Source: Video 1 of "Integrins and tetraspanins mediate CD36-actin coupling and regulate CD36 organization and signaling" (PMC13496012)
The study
The authors ask how the surface receptor CD36, whose intracellular ends are very short, is linked to the actin cortex under the plasma membrane of human microvascular endothelial cells. They compare wild-type CD36 with a point mutant, G12V, in its N-terminal transmembrane domain.

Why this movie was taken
It is an example of the raw live single-molecule imaging used to track CD36. TIME cells (immortalised endothelial cells) stably expressing mNeonGreen-actin at low level were transfected with HaloTag-CD36, sparsely labelled with the dye JF549, and imaged by TIRF microscopy at 37°C. Only the JF549 (CD36) channel is shown, in greyscale; actin is not shown. Left panel: wild type (CD36-WT); right panel: mutant (CD36-G12V), in different cells. Bright spots are labelled CD36. Frames are 0.1 s apart; the printed clock runs from 0.0 to 4.8 s (caption: 49 frames; this file: 48). Each panel is a 16.2 × 16.2 µm crop; no scale bar.

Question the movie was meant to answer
How do individual CD36 molecules move at the cell surface, and does their movement differ between wild type and G12V?

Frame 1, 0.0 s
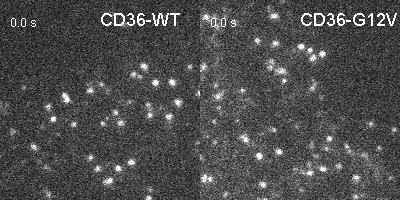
CD36 is a scavenger receptor that binds thrombospondin-1, oxidised lipoproteins and fatty acids. Its large extracellular domain is anchored by two transmembrane helices, leaving only short tails in the cytoplasm. In other work, cortical actin restricts CD36 diffusion, and this confinement promotes receptor encounters, clustering and signalling through Src-family kinases such as Fyn. With so little protein inside the cell, CD36 may couple to the cortex through its membrane-embedded part, perhaps via partner proteins or lipids. G12V tests this by replacing a small glycine with bulkier valine in the N-terminal helix, which could disturb helix packing. If that coupling matters, the mutant's mobility or confinement should change.

At time zero, both wild-type and G12V receptors are present at or very near the basal membrane, seen as separate, near-diffraction-limited spots, so the mutation does not prevent delivery there. Brighter spots may hold several labelled receptors, while faint, smeared ones may be moving during the exposure or lie deeper in the TIRF field. A few spots sit close together, but one frame cannot distinguish association from chance proximity. Because labelling is sparse, most CD36 is unseen, and spot density says little about expression. Mobility cannot yet be judged for either form.

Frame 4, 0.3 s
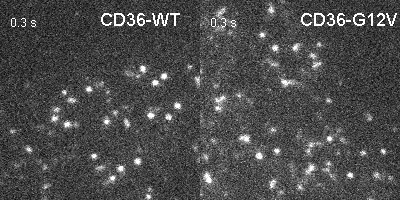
CD36 is moving laterally in the membrane, and both forms include fast and nearly stationary receptors. Among the wild-type spots, one holds its place for all 0.3 s, while a close neighbour appears to shift by roughly 0.8 µm. Some mutant receptors are equally still as others jump or smear within one exposure. Fast molecules are probably diffusing freely in the bilayer; still ones could be trapped by cortical actin, clustered, or held in structures such as caveolae or clathrin pits, which this channel cannot separate.

Receptors also meet and part. An elongated wild-type spot resolves into two that move away from each other, so it was at least two labelled receptors. In the mutant, two neighbours overlap as one brighter spot by 0.2 s, then appear as two again at 0.3 s. Such brief overlap fits chance encounter or short-lived binding. With so few steps, and different cells, no wild-type versus G12V difference can yet be judged.

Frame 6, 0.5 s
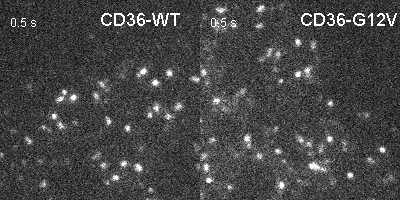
CD36 keeps mixing in the membrane by diffusion, with mobile receptors passing others that barely move. Among the wild-type receptors, two hold position to within about 0.1 µm over 0.2 s, while a receptor beside one of them shifts by about 0.5 µm. Neighbours this close share much the same membrane, so the contrast argues against stage drift and suggests local tethering or confinement, though random diffusion also gives short steps. The mutant has equally still receptors, so G12V does not abolish immobility.

Brief contacts also continue. A smeared mutant spot gives way to two separate ones, probably receptors parting, and another labelled receptor then approaches the brighter of them. A stationary mutant spot dims in place, which could mean one label bleached, an unresolved neighbour left, or it moved deeper in the TIRF field. Fast receptors jump far enough that identities between frames are uncertain, and no difference between the forms is evident yet.

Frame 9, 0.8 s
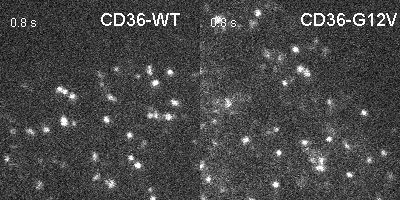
CD36 now shows contacts that last roughly one to two tenths of a second, in both forms. Two wild-type receptors beside a third overlap as one brighter spot at 0.6 and 0.7 s, then resolve again at 0.8 s, while a second wild-type pair closes from about 0.9 µm and overlaps by 0.8 s. A mutant pair does the same more briefly, merging at 0.7 s and separating at 0.8 s. Weak, reversible binding would look like this, but so would receptors kept within the same small patch of membrane, or chance crossings below the resolution limit.

Mobility also remains mixed. Two wild-type receptors barely move over 0.3 s, while another travels about 0.8 µm toward a nearly still neighbour. In the mutant, several receptors stay put, and one faint, smeared spot sharpens and brightens nearly in place, so it may have slowed or become trapped, or moved closer to the coverslip. Nothing yet separates G12V from wild type by eye.

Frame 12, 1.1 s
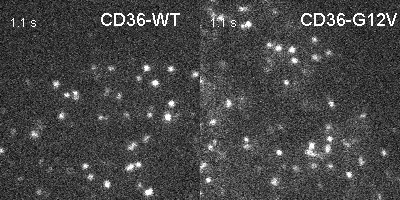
CD36 contacts are breaking as well as forming, most clearly in one mutant spot. It stays compact and nearly still to 0.9 s, lengthens at 1.0 s, and by 1.1 s is two dimmer spots about 0.6 µm apart. It probably held two labelled receptors, one of which came free, although a second arriving unseen would look similar. If so, G12V receptors can stay together for at least a tenth of a second.

Wild-type receptors behave alike: the pair that overlapped at 0.8 s is about 1 µm apart by 1.0 s, and another pair merges at 1.0 s and parts at 1.1 s. Such quick partings suit chance crossing or weak binding better than stable dimers.

Mobility may also switch: faint mutant smears give way to several compact spots, as if receptors slowed. Both forms still include receptors that hardly move over 0.3 s, so no difference is evident by eye.

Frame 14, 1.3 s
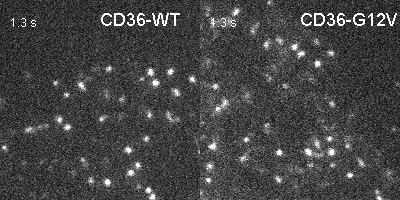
CD36 leaves apparently stable spots as well as brief contacts. A bright wild-type spot stays compact and almost still through 1.2 s, then at 1.3 s is dimmer and drawn out over about 0.6 µm. It probably held several receptors, or one trapped receptor joined by others, and some are now moving. Bleaching could explain the dimming but not the spread. Another wild-type spot lengthens at 1.2 s and resolves into two, again about 0.6 µm apart.

Neighbours still differ sharply. One wild-type receptor does not measurably move over 0.2 s while the receptor beside it travels about 0.9 µm, which favours local tethering or confinement. A long wild-type streak could be one fast receptor or several faint ones in a row.

Among mutant receptors, some also hold still. A close G12V pair shifts in roughly the same direction but remains resolved about 0.8 µm apart, so direct binding is unlikely; shared movement may be chance. Still no clear difference by eye.

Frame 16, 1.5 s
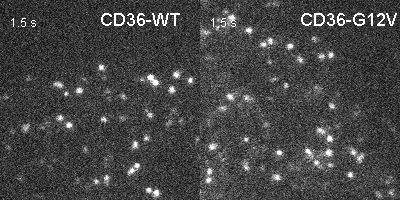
CD36 mobility changes within tenths of a second, probably as receptors alternate between free diffusion and brief slowing. A smeared G12V receptor becomes compact and bright at 1.4 s, then shifts only about 0.3 µm. A wild-type smear likewise gives way to one compact spot at 1.4 s before dissolving into fainter signal. Transient trapping would do this, as would random short steps or different receptors passing through.

Some receptors stay put as neighbours wander. One wild-type receptor holds still while its partner closes from about 1.0 to 0.6 µm, and another stays fixed with a mobile receptor beside it. A G12V receptor also barely moves for 0.2 s.

The G12V pair that stayed 0.8 µm apart now separates to about 1.4 µm, weakening any link between them, while another G12V pair closes to 0.6 µm. The long wild-type streak leaves a bright spot near its end and scattered faint ones, favouring several receptors over one fast one. The two forms still look alike by eye.

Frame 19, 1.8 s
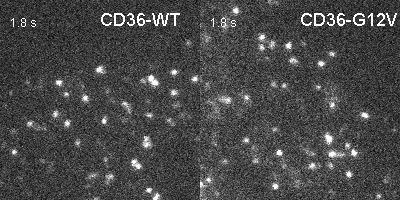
CD36 receptors that stay put are being met by mobile ones, in both forms. A G12V receptor holds its place to within about 0.1 µm while its neighbour closes from roughly 0.9 µm and overlaps it as one brighter spot by 1.8 s. One of a wild-type pair likewise barely moves as its partner comes from about 1 µm to partial overlap. An anchored or clustered receptor could capture passing CD36 this way, but a random walk could also bring the mobile one close; only the dwell time would show binding.

Two other wild-type pairs stay within about 0.7 µm for all 0.3 s, one overlapping and partly separating as it reorients. That outlasts most contacts so far and suggests a shared confining patch or weak rebinding more than a rigid dimer.

One isolated G12V receptor hardly moves throughout. Another bright G12V spot appears by 1.6 s near a faint smear, then moves about 0.5 µm, so it probably slowed, or reached the membrane there. No clear difference between forms is visible.

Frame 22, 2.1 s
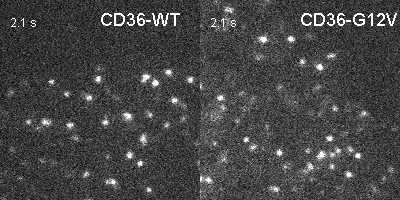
CD36 sustains a slightly longer contact here, while a pair that looked loosely held together comes apart. Two wild-type receptors, partly overlapping at 1.8 s, form one compact, bright spot at 1.9 and 2.0 s that lengthens again at 2.1 s. Weak binding or a shared confining patch would both allow this. Another wild-type pair separates steadily from about 0.5 to 1.1 µm, so its earlier closeness was at most temporary.

G12V receptors meet and disperse too: two close from about 1.0 µm into one bright spot by 2.1 s. Another bright mutant spot dims at 1.9 s as fainter signal stretches away, leaving a compact, dimmer spot in place, which suggests that one receptor left another behind.

One wild-type receptor stays within about 0.1 µm for 0.3 s while its neighbour travels about 0.6 µm, and two G12V receptors are equally still. Local tethering or confinement therefore remains plausible in both forms, with no clear difference by eye.

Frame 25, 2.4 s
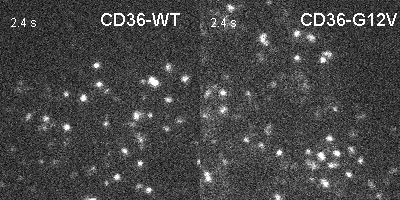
CD36 receptors meet again soon after parting here, in the mutant as in earlier wild-type pairs. One bright G12V spot opens into two about 0.7 µm apart at 2.2 s, is a single bright spot at 2.3 s, and lengthens again by 2.4 s. Weak rebinding or a shared confining patch would favour this, although a different receptor could have arrived.

Wild-type receptors also converge: a pair about 0.9 µm apart until 2.2 s becomes one large, bright spot by 2.4 s, with fainter signal left behind. Another wild-type spot stretches and resolves into two roughly 1 µm apart, while one disperses into faint signal before a compact spot appears nearby, as if a fast receptor slowed.

Still receptors persist in both forms. One G12V receptor barely moves for 0.3 s while its neighbour drifts about 0.6 µm, and a wild-type neighbour pair behaves similarly. This again fits local tethering or confinement, with no clear effect of G12V by eye.

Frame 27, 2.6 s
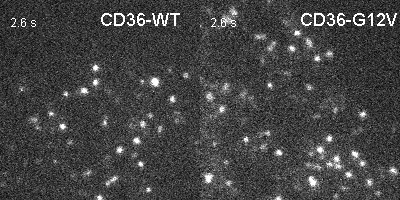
CD36 now gives one of its longer contacts. The bright wild-type spot formed when two receptors met stays compact, shifting only about 0.1 µm over 0.2 s, as a co-trapped or weakly bound pair would, although one receptor may have bleached or left. In the mutant, the pair that had reunited parts again to roughly 1.2 µm, and another opens to about 1.1 µm, so neither was stably bound.

One G12V receptor stretches into a straight streak for a single exposure, then reappears compact about 0.4 µm from its start. It probably made a fast excursion and was slowed again. In other cells actin and microtubules can guide CD36 along linear corridors, but one streak could equally be chance. A faint mutant smear also sharpens nearly in place, suggesting slowing or movement closer to the coverslip.

Several G12V receptors and one wild-type receptor remain still, so immobility persists in both forms, with no clear difference by eye.

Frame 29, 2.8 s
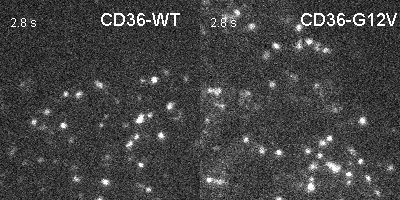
CD36 mobility again switches within a tenth of a second, now with a fast excursion ending beside a still receptor. One G12V receptor stays within about 0.1 µm as a streak forms next to it, and a compact spot then sits about 0.6 µm away, where the nearest neighbour had been about 1.2 µm off. A mobile receptor probably ran up and slowed there, although identity through the streak is uncertain. A wild-type receptor likewise smears for one exposure and is compact again about 0.6 µm on.

Contacts also turn over. Several nearby G12V receptors gather into one bright, elongated spot, and a wild-type spot is joined by a second. Another wild-type pair closes from about 1.6 to 0.8 µm. The bright wild-type spot formed earlier dims by 2.8 s, and what remains sits about 0.25 µm from the place its held member had kept since the start. The held receptor is therefore probably the one that bleached or left, and its mobile partner stayed.

Three other G12V receptors and one wild-type receptor do not measurably move, so local holding persists in both forms without a visible mutant effect.

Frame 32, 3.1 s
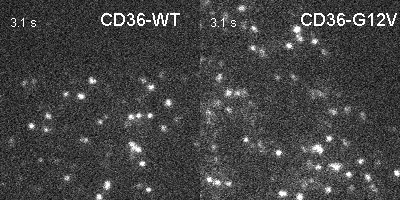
CD36 is again both losing and holding contacts, and one mutant receptor runs along a straight path. This G12V receptor, near the cell margin, covers about 0.8 µm in 0.3 s in steps that all lie on one line, as diffusion within a narrow corridor between cortical barriers would look, though so few steps could still be chance.

The bright wild-type spot that a second receptor had recently joined lengthens, then splits into two by 3.1 s, about 0.6 µm apart, beside a third receptor that barely moves. That favours chance overlap or weak binding. Another wild-type pair closes from about 0.9 µm and stays partly overlapping, so a shared confining patch remains plausible. The receptor left from the earlier bright wild-type spot steps about 0.4 µm at 3.0 s and moves on, leaving that long-held site empty.

Several G12V receptors near a still one pass through a streak into one bright, elongated spot by 3.0 s. The cluster below it, assembled by 2.8 s, stays near its place for all 0.3 s, a longer association than most so far. Several receptors of each form stay within about 0.1 µm, so immobility survives the mutation, with no clear difference by eye.

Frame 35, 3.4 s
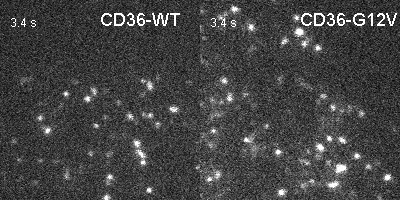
CD36 gathers in the mutant near the cell margin. Two G12V receptors about 0.8 µm apart merge at 3.2 s into one bright spot with roughly three times the signal of a single held spot, and it shifts only about 0.2 µm by 3.4 s while other receptors stay around it. A shared trap, weak binding, or a pit or fold in the membrane could hold them together.

Other G12V contacts loosen and re-form. The lower of two clusters farther into the cell resolves at 3.2 s into two receptors about 0.6 µm apart, holds that spacing at 3.3 s, then reads as one elongated spot at 3.4 s. The upper cluster tightens and hardly moves, next to a receptor that is fixed throughout. Another G12V pair closes from about 1.4 µm, overlaps at 3.3 s and parts to about 1.2 µm, as a chance encounter would.

Wild-type receptors do likewise. The partly overlapping pair opens to about 0.8 µm, bringing one receptor beside a third that stays still. A streak about 1.2 µm long bridges two other wild-type positions, then a compact spot remains at its far end, suggesting a fast run that slowed, or a merger. Both forms still mix held and mobile receptors.

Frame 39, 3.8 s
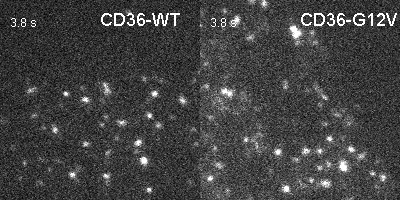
CD36 keeps gathering at the bright mutant spot near the margin. Separate G12V receptors within about 1.5 µm of it draw in or disappear, and by 3.8 s it carries about four times the signal of a single held spot. Mobile receptors are probably being captured there, although none can be followed through the merger, and delivery from inside the cell could also add label.

Farther in, one member of the lower G12V cluster keeps its place while its partner opens to about 0.8 µm at 3.7 s; the two are one bright spot again at 3.8 s. That fits a held receptor met repeatedly by a mobile one. The upper cluster comes apart into spots about 1.1 µm apart, while the fixed receptor beside it does not measurably move. That receptor's other neighbour approaches to 0.8 µm, then retreats to about 2.0 µm along the straight path it ran earlier. Reversing on one line supports a narrow corridor over chance.

Among wild-type receptors, one joins a still neighbour by 3.6 s, and the merged spot hardly moves for 0.2 s, consistent with capture or shared confinement. Two wild-type receptors are equally still, so both forms still show local holding.

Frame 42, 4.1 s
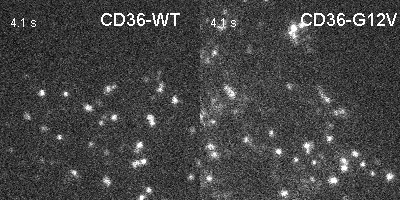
CD36 ends one of its longer wild-type contacts. The bright spot formed when a receptor joined a still neighbour stays compact to 4.0 s, then resolves at 4.1 s into two about 0.7 µm apart, with the still member in its original place. Roughly 0.4 s together suggests weak binding or a shared confining patch more than a stable dimer. Another wild-type pair closes steadily from about 1.1 to 0.5 µm, mostly because one receptor moves toward a slower partner.

The bright G12V group near the margin opens at 4.0 s into at least three spots within about 1 µm, then draws together again at 4.1 s. It is therefore a loose group of separable receptors kept in one small area, rather than a single rigid particle. Farther in, the re-formed G12V cluster opens into two about 0.6 µm apart: one stays fixed while the other moves around it.

Elsewhere, elongated G12V signal recurs along one line beside the cell margin for 0.3 s, resolving into two spots once. Several receptors in a linear corridor or along a membrane fold could explain it, as could a chance row. Several receptors of both forms barely move, so local holding persists, with no clear mutant effect by eye.

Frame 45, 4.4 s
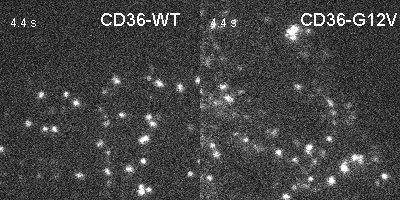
CD36 held and mobile receptors meet again here, most clearly in the wild type. One receptor stays within about 0.1 µm and changes from faint to compact as another closes on it from about 1.4 to 0.8 µm. A second still receptor is approached from about 2.1 to 1.1 µm, while a third holds position as its partner leaves, from about 0.7 to 1.3 µm. Approach and departure fit a random walk past locally held receptors without needing attraction. One wild-type pair overlaps fully at 4.2 s and resolves nearly in place by 4.4 s, as in a shared confining patch.

In the mutant, the group near the margin draws into one compact spot at 4.2 s, four to five times as bright as a single held spot, and at most one or two separate receptors remain in the patch around it, where five to eleven had moved before 2.8 s. Lasting capture or a change in the membrane there could do this; one cell cannot tie it to G12V. The linear signal beside the margin lengthens to roughly 2.4 µm at 4.3 s, then fades into faint spots, which strengthens the case for several receptors sharing a corridor or membrane fold, though actin is unseen. Three G12V receptors stay fixed.

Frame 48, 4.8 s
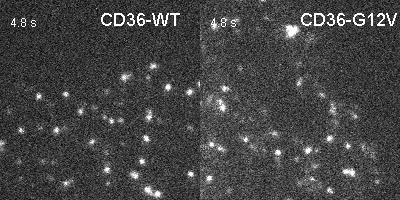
CD36 ends the movie with held and diffusing receptors still side by side in the same membrane. One wild-type receptor does not measurably move while its partner leaves steadily, from about 1.1 to 1.8 µm. A second is equally still as a neighbour approaches from about 1.3 to 0.9 µm, then retreats. Four G12V receptors also keep their places, so local tethering or confinement survives the mutation in at least some receptors.

Most contacts remain reversible. A wild-type pair about 0.6 µm apart merges, then lengthens as if reorienting, and a G12V spot splits to about 0.8 µm before its members partly overlap again. The G12V group near the margin is different: it loosens at 4.5 and 4.6 s but is one compact, bright spot at 4.8 s, so its members are kept together although they can move within it. G12V spots reappear along the earlier line, supporting a corridor or membrane fold.

No general mutant effect is visible by eye, but a modest shift in diffusion or in the confined fraction could be hidden. Detecting it needs many trajectories from many cells, and linking it to the cortex needs the actin channel.

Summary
CD36 moves by lateral diffusion in the endothelial plasma membrane, interrupted by local holding. Its short cytoplasmic tails leave open whether the cortex holds it directly, through partners, or via the membrane. In both forms, held and mobile receptors coexist from the first steps (0–0.3 s) to the end. Mobile receptors shift about 0.5–1 µm in a tenth to a few tenths of a second, smearing within an exposure, and some sharpen into compact spots as if slowed (1.4 s, 2.6–2.8 s). Receptors also meet and part. Many overlaps last 0.1–0.2 s; a wild-type pair stayed together about 0.4 s before resolving at 4.1 s, and a G12V pair, one member fixed, opened and re-formed between 3.2 and 4.0 s. Weak binding, shared confining patches or chance crossing could explain these contacts. Most of the membrane shows no progressive change. The exception is a patch near the G12V cell's margin, where separate receptors gave way to one bright group from 3.2 s on. Actin is not shown, so cortical trapping remains an inference.

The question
The movie answers partly. It shows that individual CD36 molecules move heterogeneously: some diffuse fast, some stay within about 0.1 µm, some probably switch (0–0.3, 1.3–1.5 and 2.6–2.8 s), and one G12V receptor keeps to a straight line (2.5–3.9 s). It does not show whether G12V changes this. Both forms contain receptors held throughout, so the mutation does not abolish holding. Linking each spot to a nearby one in the next frame gives a median step of about 0.15–0.17 µm in both forms, with about a third under 0.1 µm, but such linking favours short steps. A shift in diffusion coefficient, confined fraction or dwell time could be missed. With one cell crop per form, uncertain identities and no actin channel, the comparison needs tracking across many cells.

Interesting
1. Four G12V sites and three wild-type sites stay occupied in essentially every frame, two of the G12V sites to within about 0.02 µm. Another wild-type receptor is as still until about 2.3 s, and its site is empty by 3.1 s. These could be anchored receptors, caveolae or clathrin pits, or label stuck to glass, although no such spots lie outside the cell. Confidence is high for the positions, low for the cause. Test with caveolin and clathrin markers, actin disruption and a dye-only control.

2. G12V receptors near the margin gather from 3.2 s into a spot four to five times as bright as a single held spot by 4.3 s, while separate spots around it fall from five to eleven before 2.8 s to one or two. It opened into at least three spots at 4.0 s, which favours a group of receptors over one vesicle. Capture, a membrane fold or local loss of contact with the glass could cause it. Confidence is high that it forms, low about cause or any link to G12V. Test with longer imaging of many cells, two-colour labelling, a membrane marker and a pH-sensitive surface tag.

3. One G12V receptor near the margin moves back and forth along 1.8 µm of a straight line between 2.5 and 3.9 s, straying only about 0.03 µm sideways, far straighter than free diffusion would give. A corridor between cortical barriers, an actin or microtubule track, or a membrane fold would do this. A second line of G12V signal lies beside the margin from about 3.7 to 4.8 s. Confidence is high for the straight path, low for its cause. Test by overlaying tracks on actin, microtubule and membrane images.

